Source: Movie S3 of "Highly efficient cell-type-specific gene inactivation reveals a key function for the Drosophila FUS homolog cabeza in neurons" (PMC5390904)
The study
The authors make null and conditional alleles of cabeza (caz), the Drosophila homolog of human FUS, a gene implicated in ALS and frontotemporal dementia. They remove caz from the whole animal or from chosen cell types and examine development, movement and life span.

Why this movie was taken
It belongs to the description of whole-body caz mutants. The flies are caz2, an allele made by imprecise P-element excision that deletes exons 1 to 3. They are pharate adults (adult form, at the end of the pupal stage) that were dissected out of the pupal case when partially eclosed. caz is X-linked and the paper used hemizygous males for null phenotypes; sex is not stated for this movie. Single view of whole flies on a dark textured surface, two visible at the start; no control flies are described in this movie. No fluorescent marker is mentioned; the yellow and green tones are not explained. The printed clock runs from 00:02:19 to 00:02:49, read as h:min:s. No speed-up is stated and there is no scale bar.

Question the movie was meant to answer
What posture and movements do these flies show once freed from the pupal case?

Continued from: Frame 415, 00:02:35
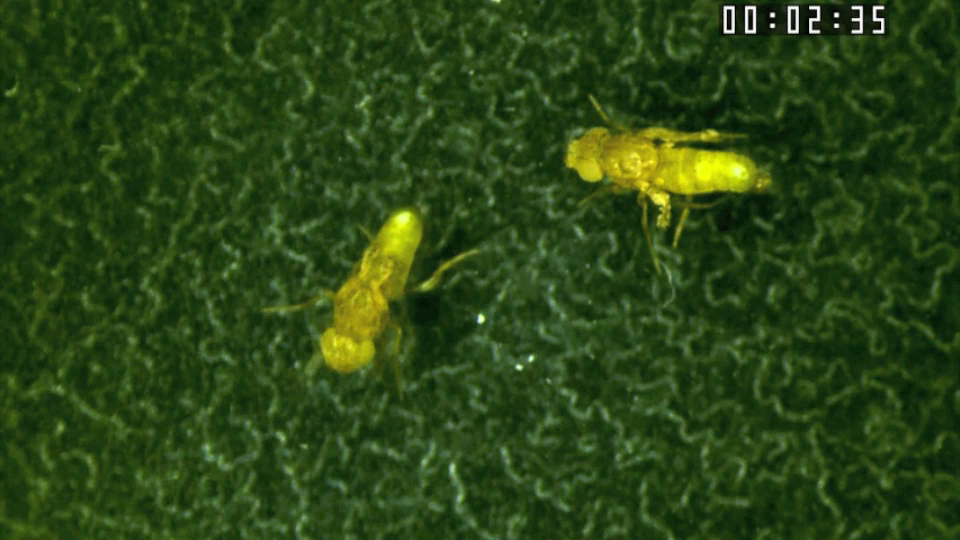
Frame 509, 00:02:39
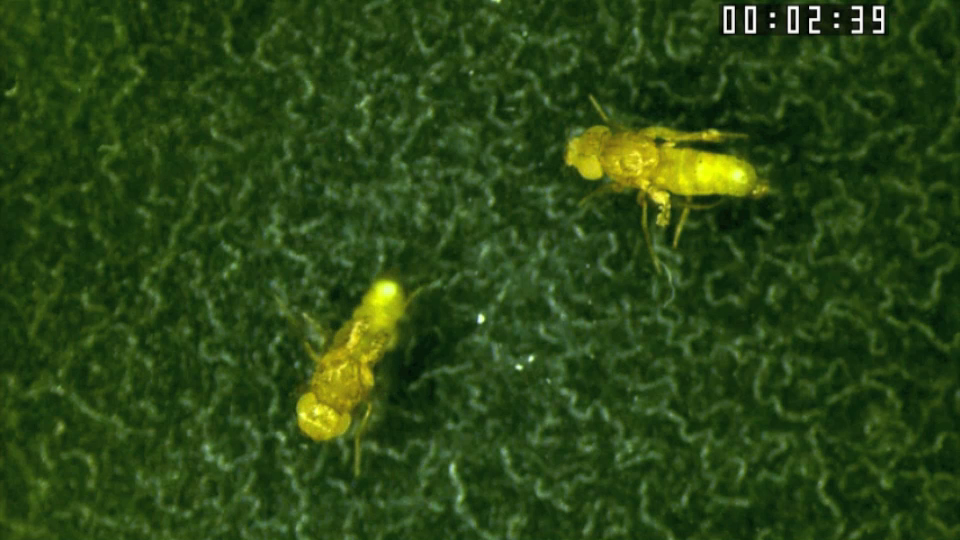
The crawling fly keeps going, so its forward movement is not a single twitch: untouched, it advances nearly half a body length in about four seconds while the specks stay in place. This supports sustained drive from the thoracic leg circuits. A leg on one side also appears to bear load: its tip stays almost where it was while the thorax passes it, so the leg ends up pointing rearward, as in the stance phase of a step. On the opposite side, a front leg extends ahead and keeps reaching forward with the body, but the long rear leg is carried along without a clear swing. The body turns about 10 degrees toward the anchored side, then straightens, probably because thrust is uneven between sides. Weak muscle drive, poor coordination or soft cuticle could each explain this.

The companion keeps its splayed legs still and does not advance, but it is not inert. At about 02:36 to 02:37 both its unexpanded wings vibrate for roughly half a second, fast enough to blur, while its thorax, abdomen and legs stay sharp. Thoracic wing muscles and their motor neurons probably drive this, so its lack of stepping does not mean a general motor shutdown.

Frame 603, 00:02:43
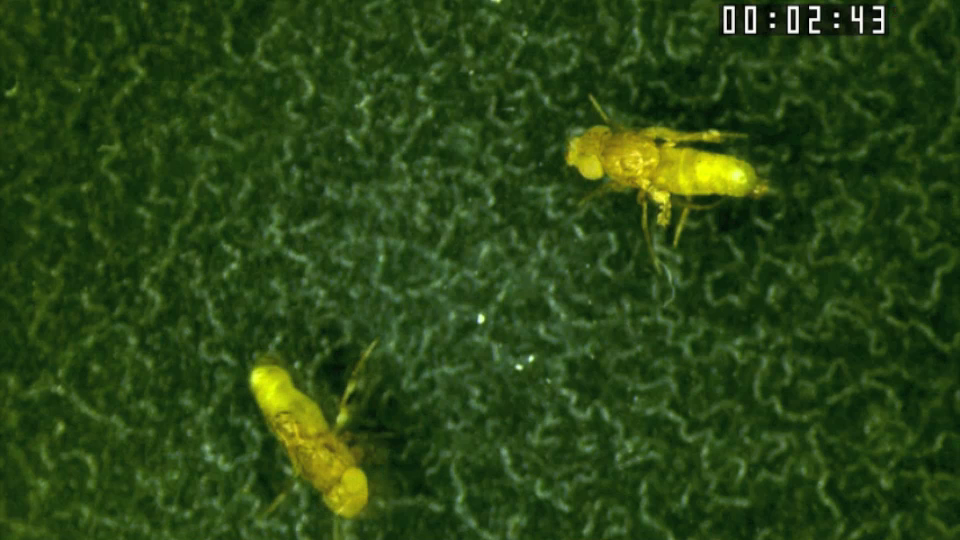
The crawling fly now steps in a more recognisable sequence, but ends in an abrupt pivot. Its front legs show ahead of the head mostly in turn, first on one side and then the other, suggesting the thoracic circuits retain some left-right alternation. Opposite the trailing rear leg, a leg swings forward and then sweeps back as the body advances by about a third of its length, resembling swing followed by stance.

In the last second, its abdomen swings fast through a wide arc while the head moves little, turning the fly by about 30 degrees toward the trailing-leg side. That leg ends up standing away from the body; it may have pushed, or simply dragged while the stepping side drove the turn. The head now shows mainly one eye, so the body has probably rolled too, consistent with poor balance or support. With no brush visible, this looks self-generated.

Its companion keeps its splayed legs essentially still, yet at about 02:40 to 02:41 its unexpanded wings vibrate again in brief bursts. Wing motor output without leg drive suggests that it is not walking because its leg circuits are little engaged or too weak, rather than because the whole animal is inactive.

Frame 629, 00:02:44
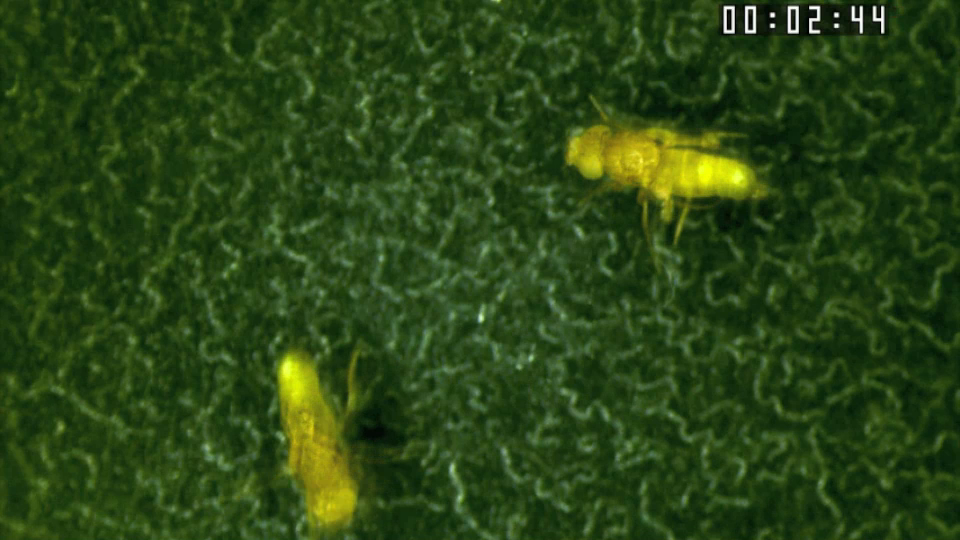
The crawling fly now turns the other way, away from its trailing leg, partly undoing its last pivot. In roughly half a second its abdomen swings toward that leg through about 25 degrees, and some of this turn is then lost as the body edges slightly forward. The trailing leg's tip stays nearly fixed during the swing, so it may anchor or pull the body, although a passive leg resting on the dish would look similar. Only later does its tip shift toward the abdomen.

As the turn ends, a leg in front of it reaches sideways and another extends on the opposite side. This recruitment on both sides suggests working thoracic circuits, but the alternating turns and small gain fit thrust that is poorly balanced or poorly timed. The head still shows mainly one eye, so the body has probably not levelled.

Its companion does not step, but its unexpanded wings vibrate once more while its legs and the specks are still, so this burst is its own movement. Only the final blur, shared with the specks, comes from the dish.

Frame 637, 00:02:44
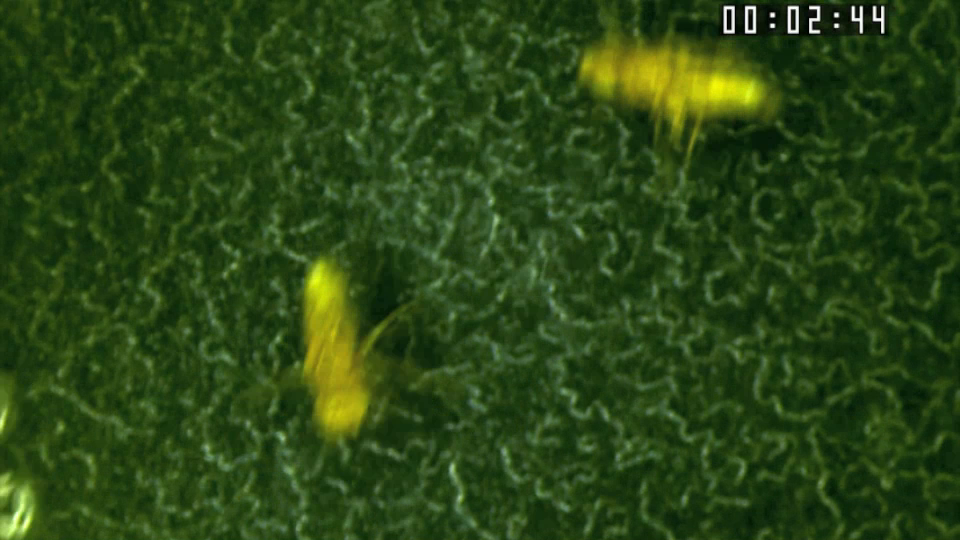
The crawling fly swings its long trailing leg outward, away from the abdomen, while the dish carries both animals along passively. The two bodies and the specks shift by nearly the same amount, so none of this travel is walking. Against that shared motion, the leg that lay alongside the abdomen opens out by roughly 30 degrees in a fraction of a second and stays out, far more than the body's slight turn can explain. The muscles that move the leg forward at its base could produce this, perhaps recruited by joint and bristle receptors as the dish jerks. The limb also lags in the direction expected of a loosely held leg, so passive deflection remains possible. If it is active, my picture of this leg as merely trailing understates its motor capacity.

No thrust or levelling visibly follows. The companion keeps its legs spread and rides with the dish, with no clear bracing, although blur could hide small contractions.

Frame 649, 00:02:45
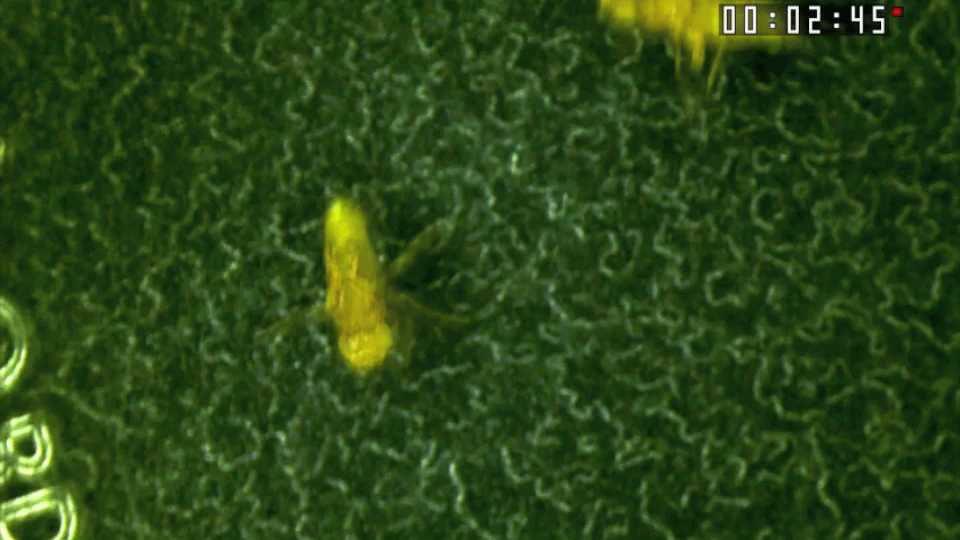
The crawling fly adds no steps while the dish carries it, but it holds a wide, three-sided spread of legs. Both flies and the dish markings shift by almost the same amount, so this travel is passive. The dish nearly stops for a few tenths of a second partway through, and even then the fly neither advances nor turns relative to the specks.

In that calmer view, the long rear leg stays angled away from the abdomen, a second leg reaches sideways in front of it, and another extends on the opposite side. The rear leg does not spring back as the dish slows, which makes a brief inertial lag less likely. Sustained muscle activity could hold it there, but so could friction or loose joints. The head looks two-lobed, probably showing both eyes, so the fly may lie more level than I recently inferred, although sharper viewing might explain this.

The companion's legs stay spread, with no clear step before it moves partly out of view.

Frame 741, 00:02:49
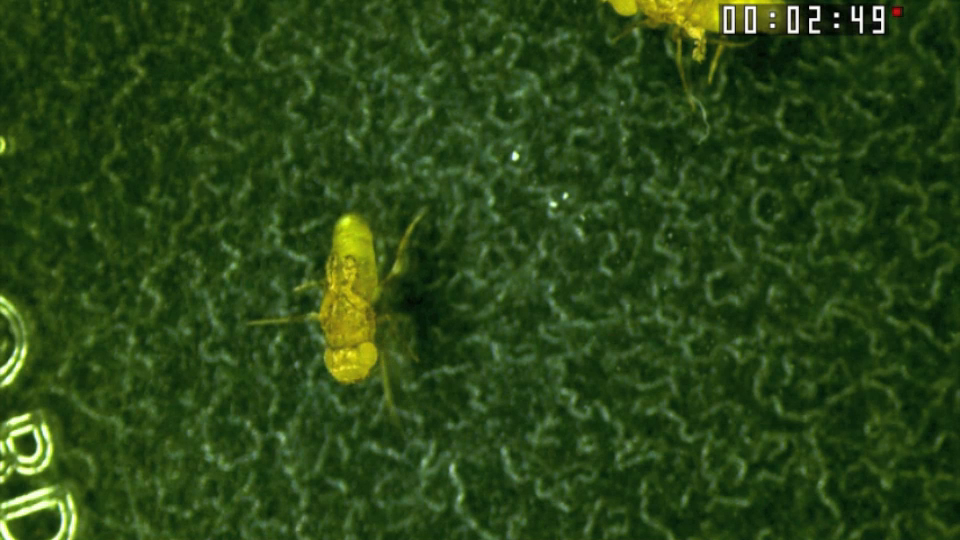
The crawling fly resumes stepping once the dish settles, but several legs together produce little travel: it advances only about a tenth of a body length in roughly three seconds while the specks stay still. A leg that reached sideways swings forward in about a second, and a front leg then reaches past the head, disappears from view and reaches out again. The long rear leg on that side sweeps back toward the abdomen before most of the advance, mainly as the body turns slightly. It could be pushing or yielding to that turn. On the opposite side, a lateral leg's tip stays nearly fixed as the thorax passes, resembling stance, and a hind leg emerges.

Thoracic circuits and muscles on both sides therefore still work, so weak force, grip or timing fits better than paralysis. This fly lies dorsal side up with unexpanded wings, so immaturity remains a confound without controls. The companion, partly out of view, shows no clear step.

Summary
Walking needs thoracic circuits, motor neurons, neuromuscular junctions and leg muscles to move and load several legs in order. In these caz2 pharate adults, that chain works in part. At first both flies lay on their side or back and moved legs without righting, one until a brush reached it at 02:23, the other until 02:25. The brush then pushed them, and rolled both over (02:23–02:28), probably leaving them dorsal side up, so that change was not self-righting. Released, both moved their own bodies: one swung its abdomen and the other pivoted about 10 degrees (02:28–02:30). The dish was then moved (about 02:30–02:32), carrying them passively. By 02:35 one fly was crawling head first unaided, covering a little over half a body length in about three seconds. It advanced nearly half a length more by 02:39 and about a third by 02:43, then pivoted one way and partly back (02:43–02:44). After another dish movement it stepped with little gain (02:46–02:49). Its companion pivoted about 15 degrees by 02:35, then held splayed legs nearly still, but vibrated its unexpanded wings in short bouts (02:36–02:37, 02:40–02:41, 02:43–02:44).

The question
The movie answers this partly. Freed flies first lie on their side or back (02:19), move single legs without righting or travelling (02:19–02:25), and, once turned by the brush, lie dorsal side up with legs spread wide rather than gathered under the body (02:39, 02:49). One crawls slowly and unevenly (02:32–02:43, again to 02:49); the other pivots, vibrates its wings and does not travel. They are therefore not paralysed, but effective locomotion is poor. Frames at 02:27 and 02:31 show brush or dish effects and say little about ability. Later work reports that caz-null pharate adults fail to eclose because of motor deficits [PMC6219715], which this picture fits. Still, two flies, half a minute, frequent handling and no dissected controls mean the movie cannot attribute the behaviour to caz loss rather than immaturity or dissection, or separate weakness from poor coordination. Soft cuticle alone can matter: flies with blocked bursicon signalling have legs that collapse under the body [PMC2942807].

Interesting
First, the crawling fly's legs worked unequally: a long rear leg mostly trailed (02:35–02:43) while opposite legs showed stance-like movement. This could mean uneven motor output, or injury during dissection. Confidence is moderate for the asymmetry, low for its cause. Track legs in many mutants and equally dissected controls, and check whether the affected side varies.

Second, the two mutants differed: one crawled while the other kept its legs splayed yet vibrated its wings (02:36–02:44). Wing motor output without leg drive could mean that leg circuits or muscles are hit harder, or that this fly was simply not trying to walk. I am confident of the wing movement and the difference, but two animals cannot explain them. Record leg and wing muscle activity together in stage-matched controls and mutants, with caz restored in neurons to see whether leg drive improves.

Third, many stepping movements yielded little travel (02:46–02:49), perhaps from weak force, poor grip or mistimed stance. Confidence is moderate that output was inefficient. Muscle may contribute as well as neurons, since caz mutants have fewer, misoriented dorsal abdominal muscles [PMC7190187]; leg muscles were not seen here. Measure leg forces and footfalls on a high-friction surface, and record neuromuscular transmission in leg muscles.

